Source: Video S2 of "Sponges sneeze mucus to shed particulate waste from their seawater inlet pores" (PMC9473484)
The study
Sponges draw seawater in through small surface pores (ostia), filter it in an internal canal system, and let it out through larger openings (oscula). The authors ask how sponges deal with solid material and keep the filter from clogging. Their main animal is the Caribbean tube sponge Aplysina archeri, followed by time-lapse in aquaria and on the reef.

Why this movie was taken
It is a comparison from another ocean basin, the Indo-Pacific massive sponge Chelonaplysilla sp., filmed ex situ by BioQuest Studios while making the film Slow Life. No treatment, dye or marker is described; it is ordinary colour photography in one view of the outer surface. The banner reads Canon 5DmkIII, 0.5 frame per min, playback 24 fps, Great Barrier Reef. The caption also says one image every two minutes (the methods give 0.5 images per second, which disagrees). No clock or scale bar is seen in the two frames checked, and total real duration is not stated. No structures are labelled in those frames.

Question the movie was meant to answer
What happens on the outer surface of this sponge over time, and how does it compare with A. archeri?

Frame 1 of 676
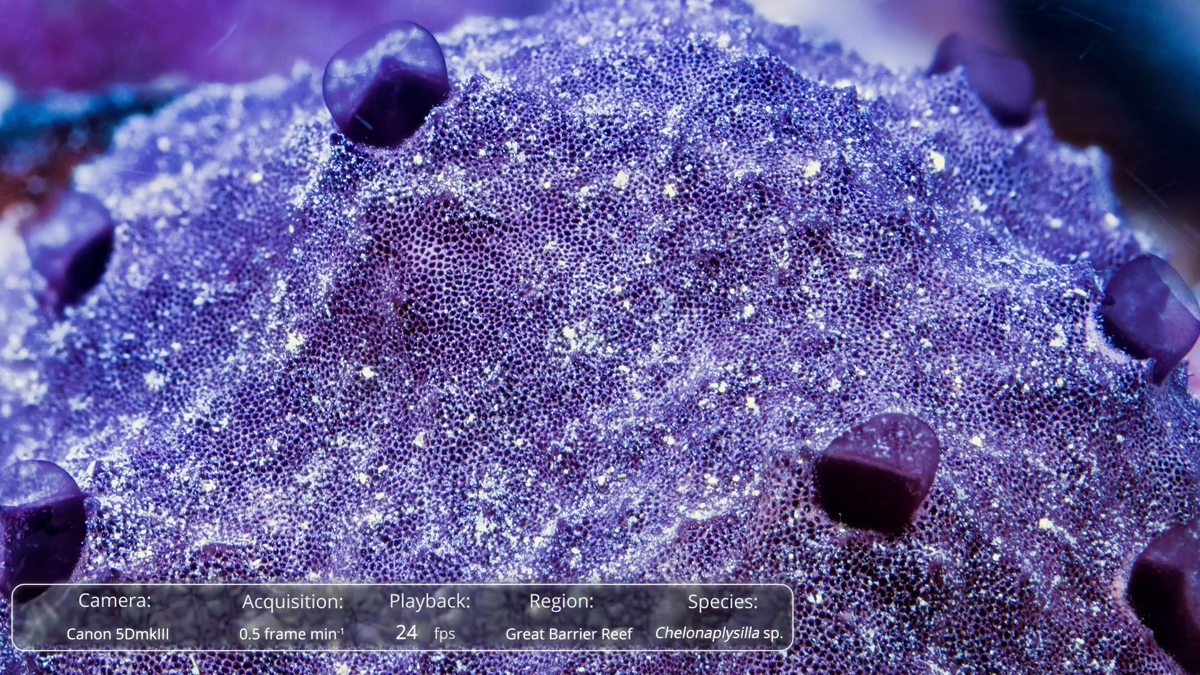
This sponge is a filter with no nerves or muscles. Flagellated choanocytes in internal chambers draw seawater through surface ostia, capture fine food particles, and drive the filtered water out through the oscula. A thin skin of pinacocytes covers the outside and lines the canals, and in other sponges it can contract to narrow pores and canals. Here the skin is stretched over a fine lattice whose dark meshes mark the inhalant surface; each may be one ostium or hold several, which this view cannot settle. The low peaks are probably conules, raised by spongin fibres beneath. The smooth, thin-walled chimneys standing above the skin are most likely oscula.

The inhalant surface is open, but it carries a heavy load of pale grains and small clumps on the ridges between meshes and over some of them. Much of this could be sediment or mucus-bound waste, yet *Chelonaplysilla* also builds foreign grains into its surface lattice, so some are probably skeleton. The smooth chimneys carry much less. The erect chimneys and open meshes fit a pumping sponge, though one still cannot show flow. The test is whether loose material stays put, is swallowed, or is gathered and shed, while built-in grains keep their place in the lattice.

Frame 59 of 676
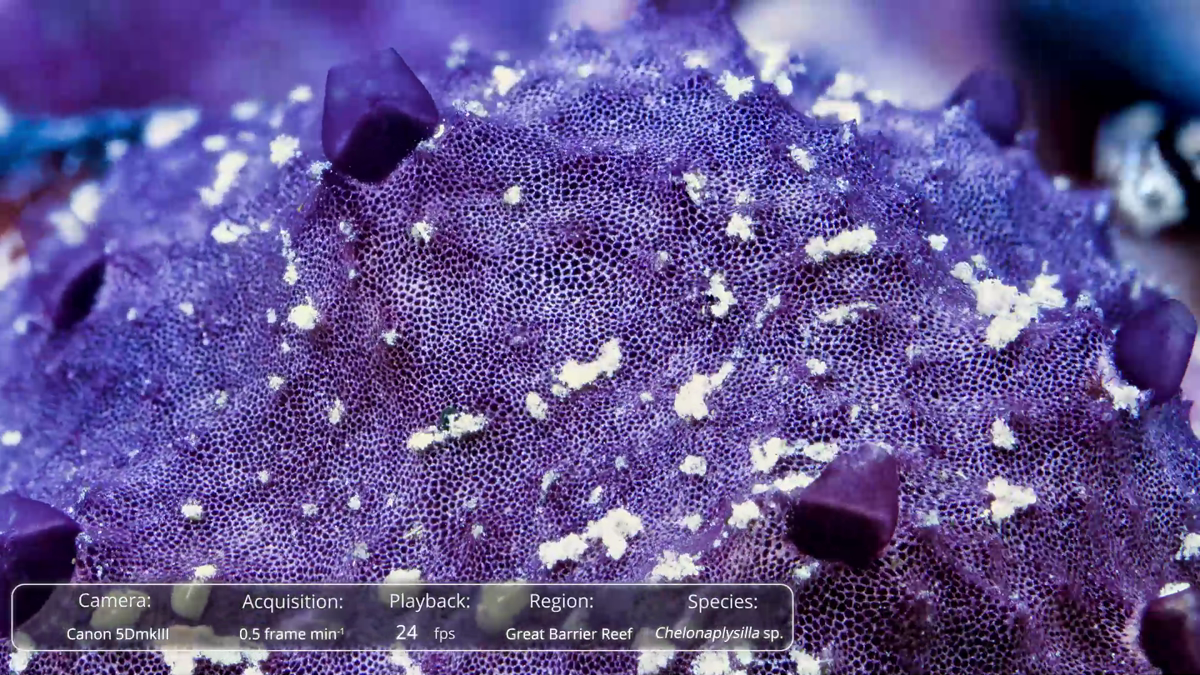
The sponge is cleaning its inhalant surface by gathering scattered grains into larger clumps while its skin contracts again and again, over about two hours at the banner's rate. Grains start to draw together on relaxed skin. By about eight minutes conules stand up across the slope, the rear osculum narrows, and the fine dusting has become branched tufts and short strings. Some 1,400 separate pieces fall to about 640 by 20 minutes and 390 by 36, leaving fewer, bulkier masses and broad stretches of open lattice.

Further bouts come at about 30, 70 and 112 minutes. The second halves the dark mouth of the front osculum; the last raises the far slope while the opposite flank stays almost smooth, so a contraction can be regional. Pinacocytes probably tighten the skin around stiff spongin fibres, which confirms the conules. Surface meshes stay open, and each bout reverses within minutes.

Stringy, cohesive clumps suggest that mucus binds the grains, and in the third bout a translucent strand trails from one clump. Gathering also continues between bouts, so contraction may speed it without being its only driver. Some clumps disappear, but merging and loss cannot be fully separated here, nor can grains from outside and material expelled through ostia. My earlier suggestion of built-in grains now fits few of them: most were loose.

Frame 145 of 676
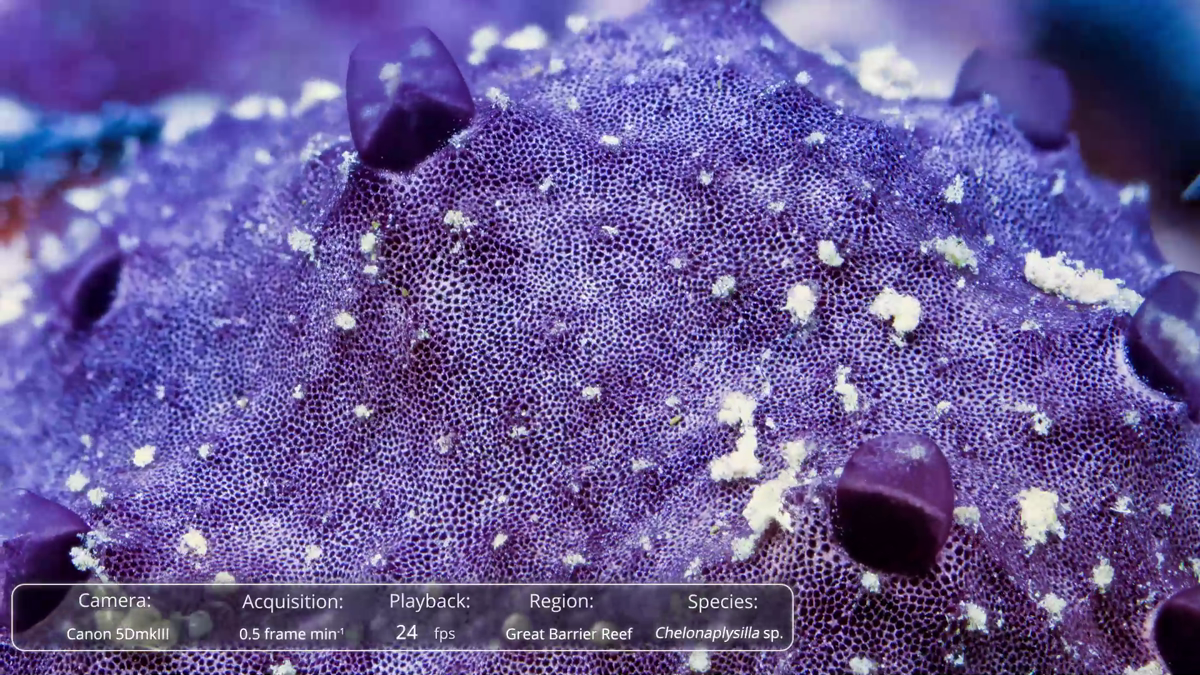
The sponge sheds waste it has already gathered as its skin contracts, then starts to load its surface again, over nearly three hours at the banner's rate. Three widespread bouts come at about 20, 54 and 120 minutes, with partial ones between. They do not start alike: in the first the rear osculum narrows while the front one is still broad, whereas in the second the front osculum shrinks to about a third before the rear one closes down. The tightening of pinacocytes therefore probably spreads from different places rather than striking everywhere at once.

Between bouts, scattered masses combine into fewer, thicker ones, including a long string on the central slope. That string and a flank clump are gone within about four minutes, as the third bout sets in, while the masses beside the front osculum stay. This fits contraction freeing mucus-bound waste, though the departure itself is not seen.

The skin then stays relaxed for some 50 minutes, and small new grains appear across the cleared slope, either fresh waste from many ostia or particles settling from the water. Meanwhile a translucent strand arcs briefly from one clump, which next appears without its upper lobes: probably mucus peeling off, although a worm-like visitor is possible. Dark green bodies beside several clumps could be grazers or algal scraps.

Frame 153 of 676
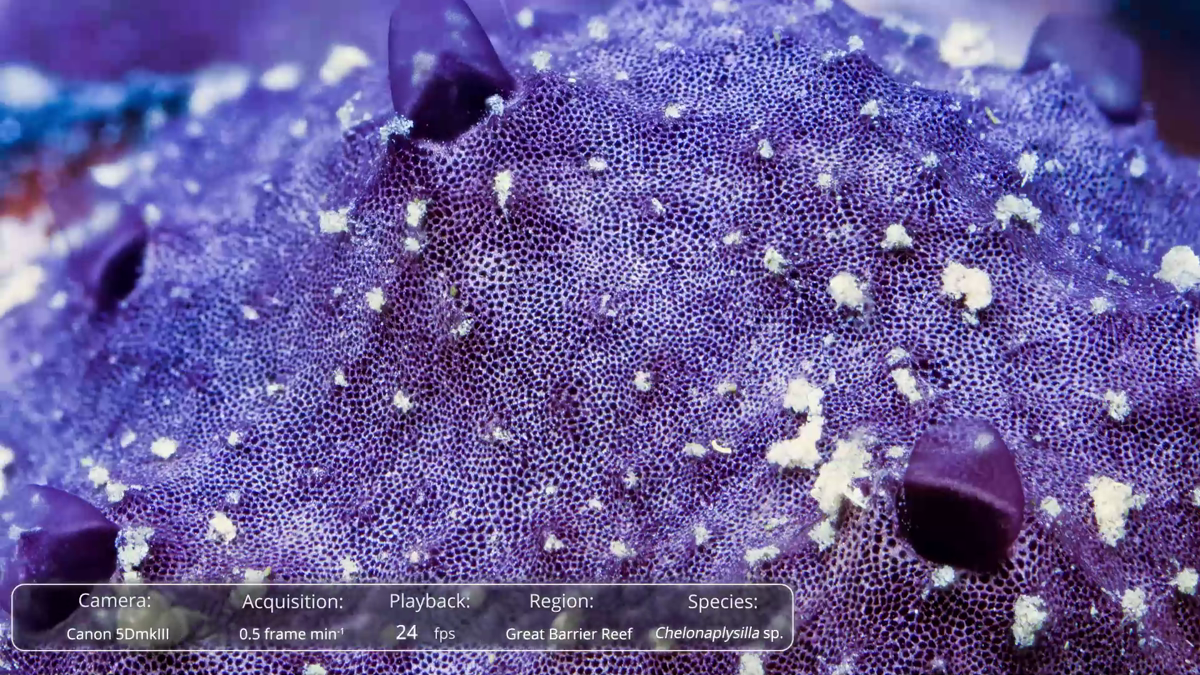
The sponge keeps compacting its waste and sheds another large piece within about 16 minutes at the banner's rate. The long mass beside the osculum at the far edge of the slope divides into two lobes. The lobe farther from the osculum is then gone within about four minutes, leaving open lattice with only a few grains, while its partner holds its place. A clean break in a cohesive mass fits mucus-bound waste that peels off piecemeal; the departure itself is not seen, so water movement or a grazer could have helped.

Elsewhere, loose fringes draw into tighter clumps, for instance below the rear osculum, probably as mucus strands shorten or the pinacocyte skin drags them. The two heavy clumps beside the front osculum persist, so shedding is local rather than synchronous.

Meshes remain open and oscula erect throughout, so this piece was lost without a visible contraction: bouts may help release waste but are not essential to it. The general shift is reframing, since the background moves too. Small curved bodies near some clumps could be grazers.

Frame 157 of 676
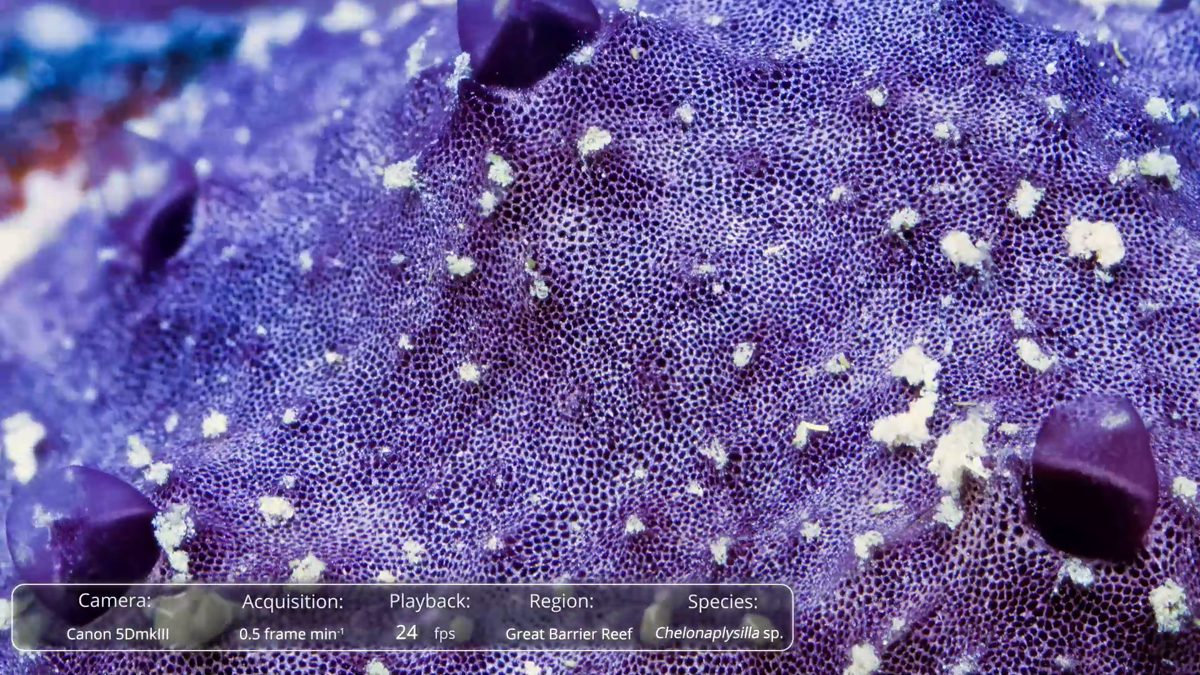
The sponge is mostly holding its gathered waste during these roughly eight minutes at the banner's rate, with only local tightening and no clear shedding of a large piece. The two heavy masses beside the front osculum keep their shapes and places on the skin, as do the large clumps upslope. Their cohesion as the view shifts still fits mucus binding, and their persistence suggests that release is intermittent, perhaps waiting until a piece loses its grip.

Below the rear osculum, an elongated clump becomes shorter and broader, probably because its mucus strands draw together or the pinacocyte skin drags them. Small pale or greenish rods change position or appear beside clumps between successive moments. That makes small visiting animals more plausible, but drifting fragments remain possible and no feeding is shown.

The oscula stay erect and the meshes open; the meshes look larger mainly because the framing is tighter, so this is not evidence of ostia widening.

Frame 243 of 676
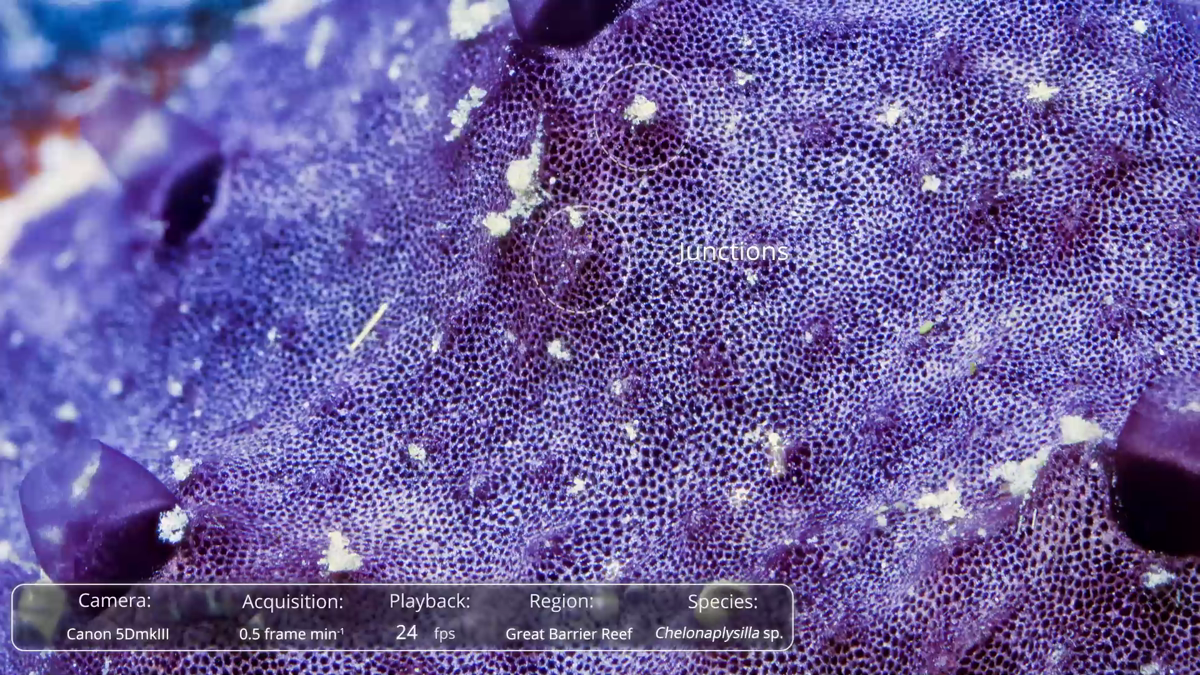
The sponge contracts, sheds its heaviest waste, then reloads through three more contractions, over nearly three hours at the banner's rate. Both masses beside the front osculum are gone within about four minutes, just as conules jut up across the whole slope, although large clumps upslope survive the same bout. Further bouts follow at about 32, 76 and 140 minutes. Each develops from relaxed skin within four to eight minutes and has largely reversed about eight minutes later, with the visible oscula narrowing and reopening. Contracting pinacocytes probably narrow the canals and expel water, so the skin sinks between stiff spongin fibres; narrowed oscula should cut outflow, though flow is not shown. Without nerves, chemical signals between cells may coordinate it: other sponges have repeated contractions that chemical messengers alter (PMC1502136).

Between bouts, new clumps collect near the front osculum and on low peaks. The label "junctions" circles two such peaks, suggesting gathering points for mucus-bound waste. Surface meshes stay open, stretched toward the peaks. Clumps sit on or beside several conules during the bouts, and substantial waste remains afterward, so contraction helps to move mucus but does not clear everything.

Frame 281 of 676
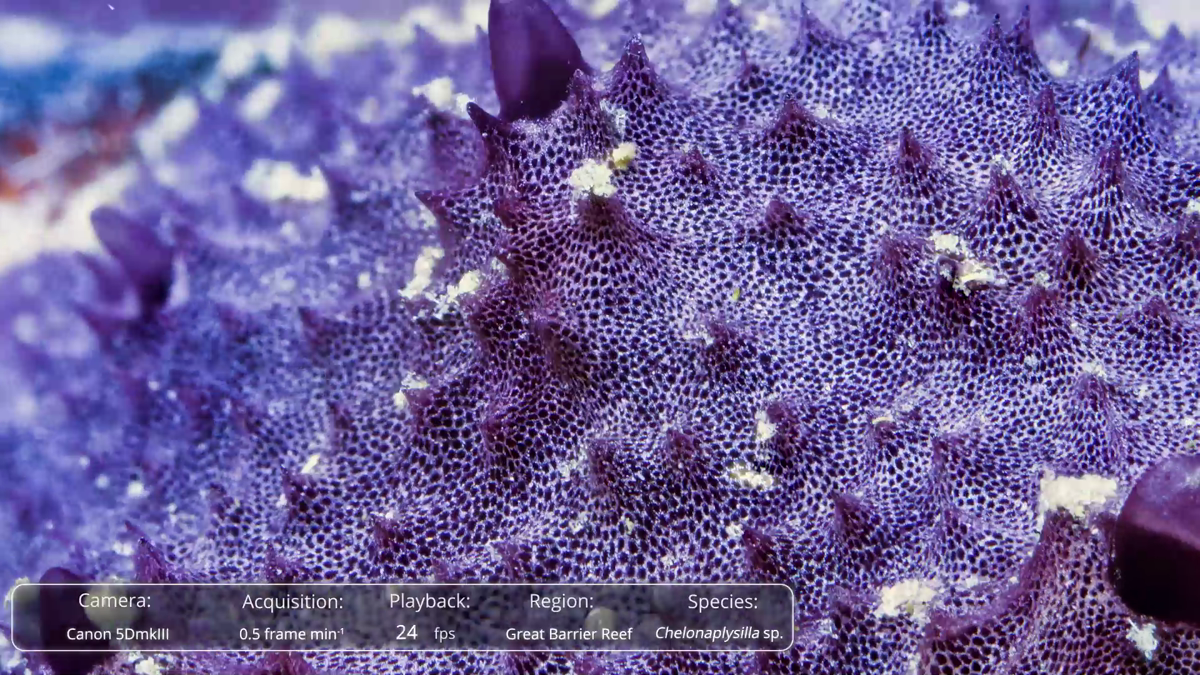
The sponge contracts three more times, so bouts recur at short but uneven intervals. At the banner's rate they come about 32 and 38 minutes apart, each developing from a relaxed surface within about 12 minutes; the first two have largely reversed within another 12. In the last, conules stand tall across the slope, and the far-side and rear oscula draw into narrow cones while the near osculum stays wider, so the oscula do not narrow equally. Pinacocytes probably generate the tension; in freshwater sponges, glutamate and ATP help coordinate contractions that can travel across the body as waves (PMC11883242).

Waste keeps gathering between bouts. Beside the near osculum, separate pieces become one thick mass around the first bout, and it survives the next two. The long mass beside the lower circled junction holds until the second bout, then leaves its place within about four minutes, with a slimmer piece found nearby afterward. Contraction may thus loosen or drag mucus, though loss cannot be told from displacement. Surface meshes remain open, stretched toward the peaks, so inlet closure is not evident.

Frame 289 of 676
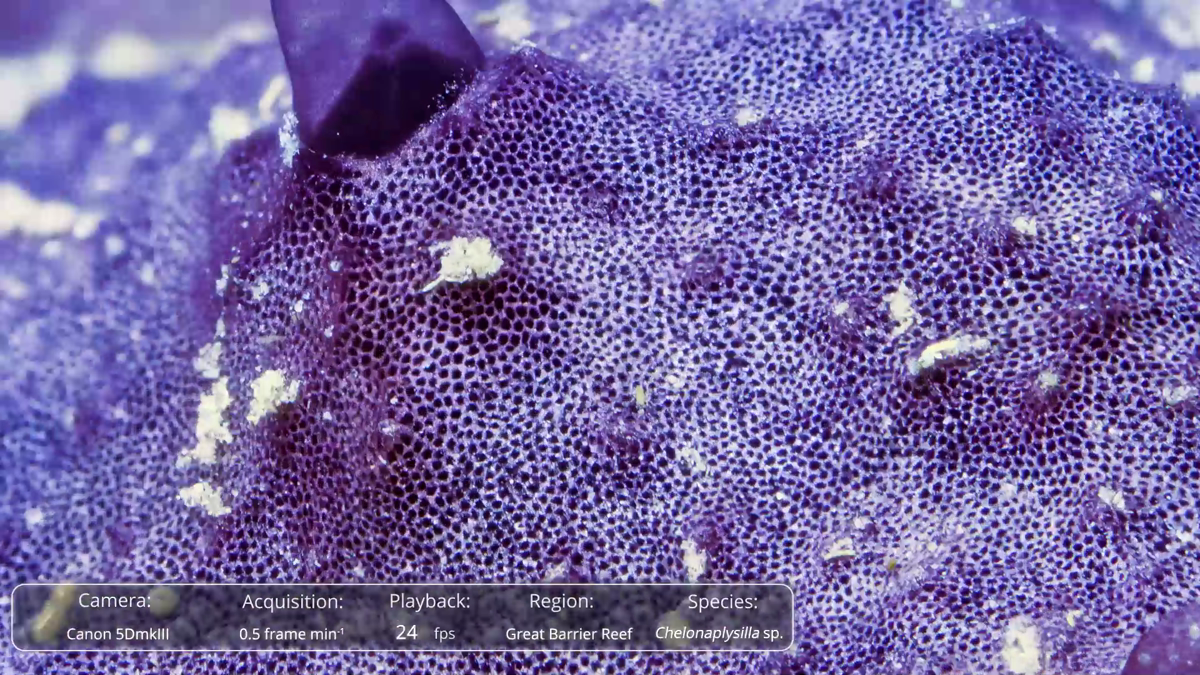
The sponge relaxes from this contraction quickly: by about eight minutes at the banner's rate, the conules have sunk to low bumps across the slope and the oscula have broadened, with the rear and far-side ones open-mouthed again. Later moments add little. Pinacocytes have probably released their tension, letting refilling canals and renewed pumping lift the skin back around the spongin fibres, though flow is not shown. Meshes once drawn toward the peaks are rounder; their larger size mostly reflects tighter framing.

The waste largely rides out this recoil. The clump near the rear osculum remains on its flattened conule, and a long piece stays by the upper junction. Beside the near osculum, the compact mass becomes a longer, looser trail along the ridge, as though its mucus were stretched by the expanding skin, before that area leaves the view. Contraction and relaxation may thus work waste loose or reshape it, but this cycle produces no clear bulk shedding. Small rods beside the clumps still shift, with no feeding visible.

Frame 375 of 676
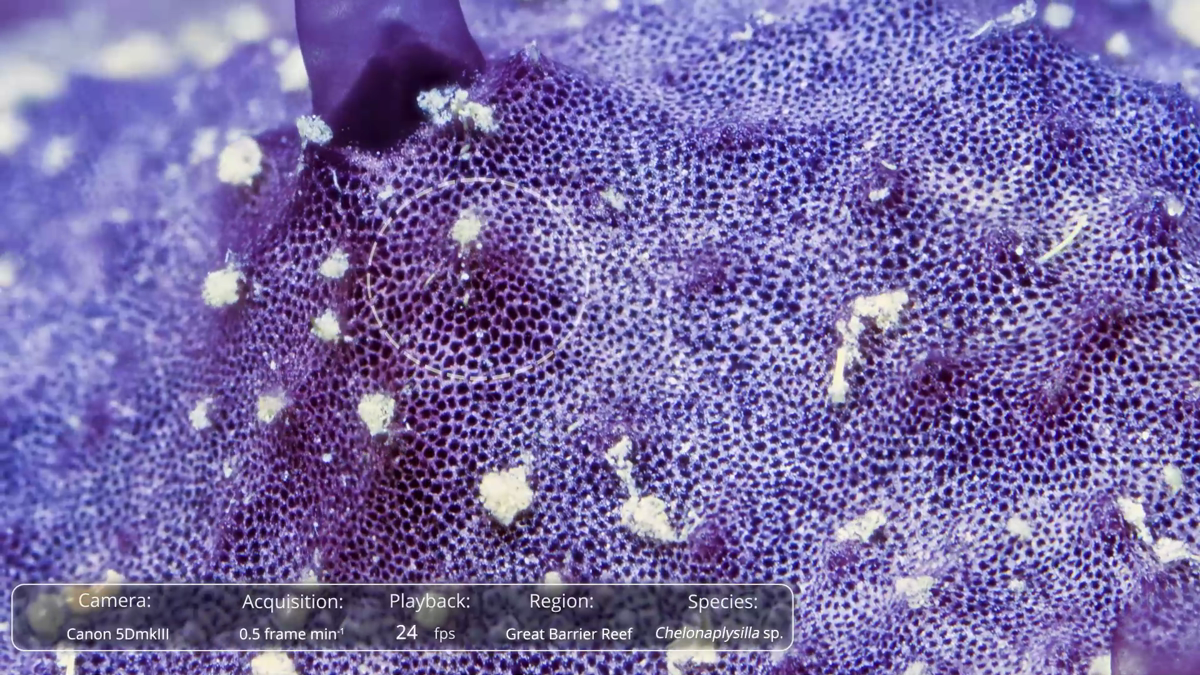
The sponge conveys its waste across the skin in steps that go with three more contractions, over nearly three hours at the banner's rate. Bouts come about 10, 66 and 118 minutes in; conules rise and the rear osculum's dark mouth falls to roughly two-thirds of its size, then to less than half, then to about 60%. The heavy clump below that osculum rides up on its conule in the second bout. It then slides about a dozen meshes away within some eight minutes as the skin relaxes, and afterward only creeps, compact throughout. As the third bout develops, a filmy mass on the upper slope crosses an even longer stretch and probably becomes the stringy clump downslope. Mucus probably acts as the raft, moved by tightening and recoil of the pinacocyte skin, with gravity or water movement as possible helpers.

Large masses on the adjoining flank creep and fuse, then leave during a relaxed stretch, whether shed or carried out of view, so not all transport needs a large contraction. Fine grains along the ridge draw into rounded balls that largely keep their places. A small clump collects near the heavy clump's former position, within the newly circled area, where tiny grains dot the lattice; fresh material from ostia would fit, but none is seen leaving a pore. A clump also builds at the base of the rear osculum.

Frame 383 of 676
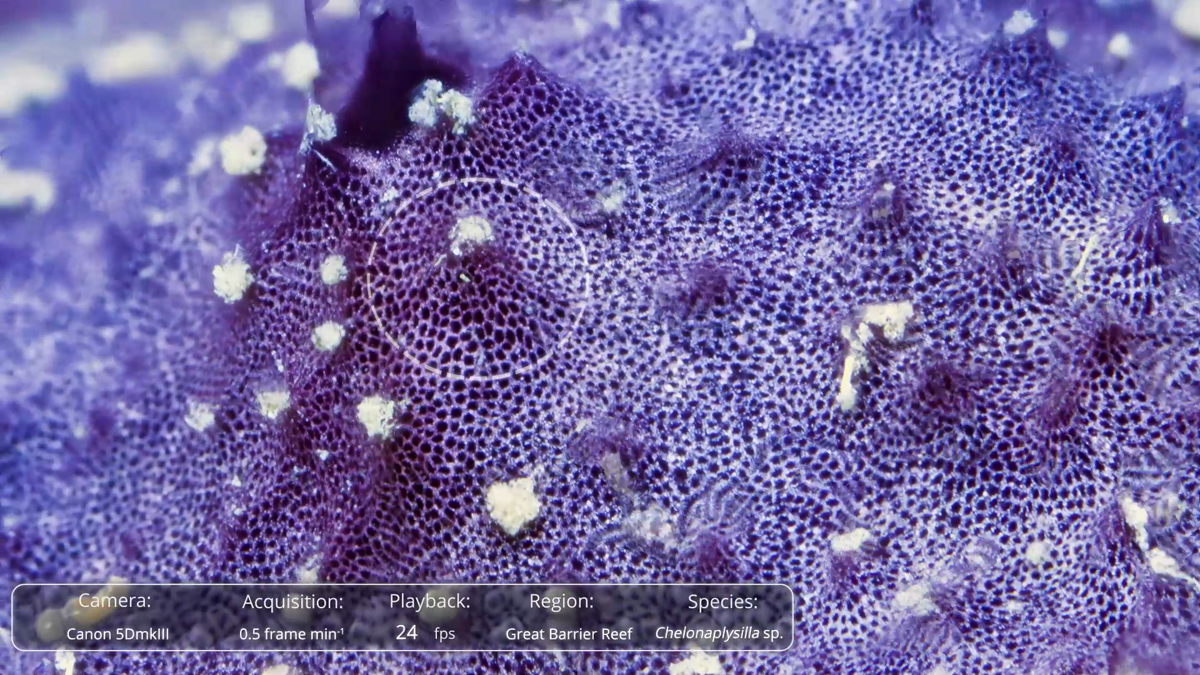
The sponge begins another contraction, and it comes on abruptly. The skin is almost unchanged for about twelve minutes at the banner's rate; within the next four, conules begin to rise and the rear osculum starts to draw into a narrower, darker cone. The far slope leads: its skin shifts about three times as far as that around the shaded flank. A start that spreads over minutes fits pinacocytes tightening under a chemical signal passed from cell to cell, squeezing the canals so that the skin sinks between the spongin fibres. Meshes stay open and stretch toward the peaks, while the circled flank deforms less.

Cleaning was under way before the contraction. In the circle, the trail of tiny grains below the small clump thins while that clump becomes fuller and rounder, probably as mucus reels them in. Most balls on the shaded flank keep their places through the onset. The stringy clump downslope looks faint and doubled, but frame blending there mixes successive moments, so it may have shifted or left; shedding is not yet shown.

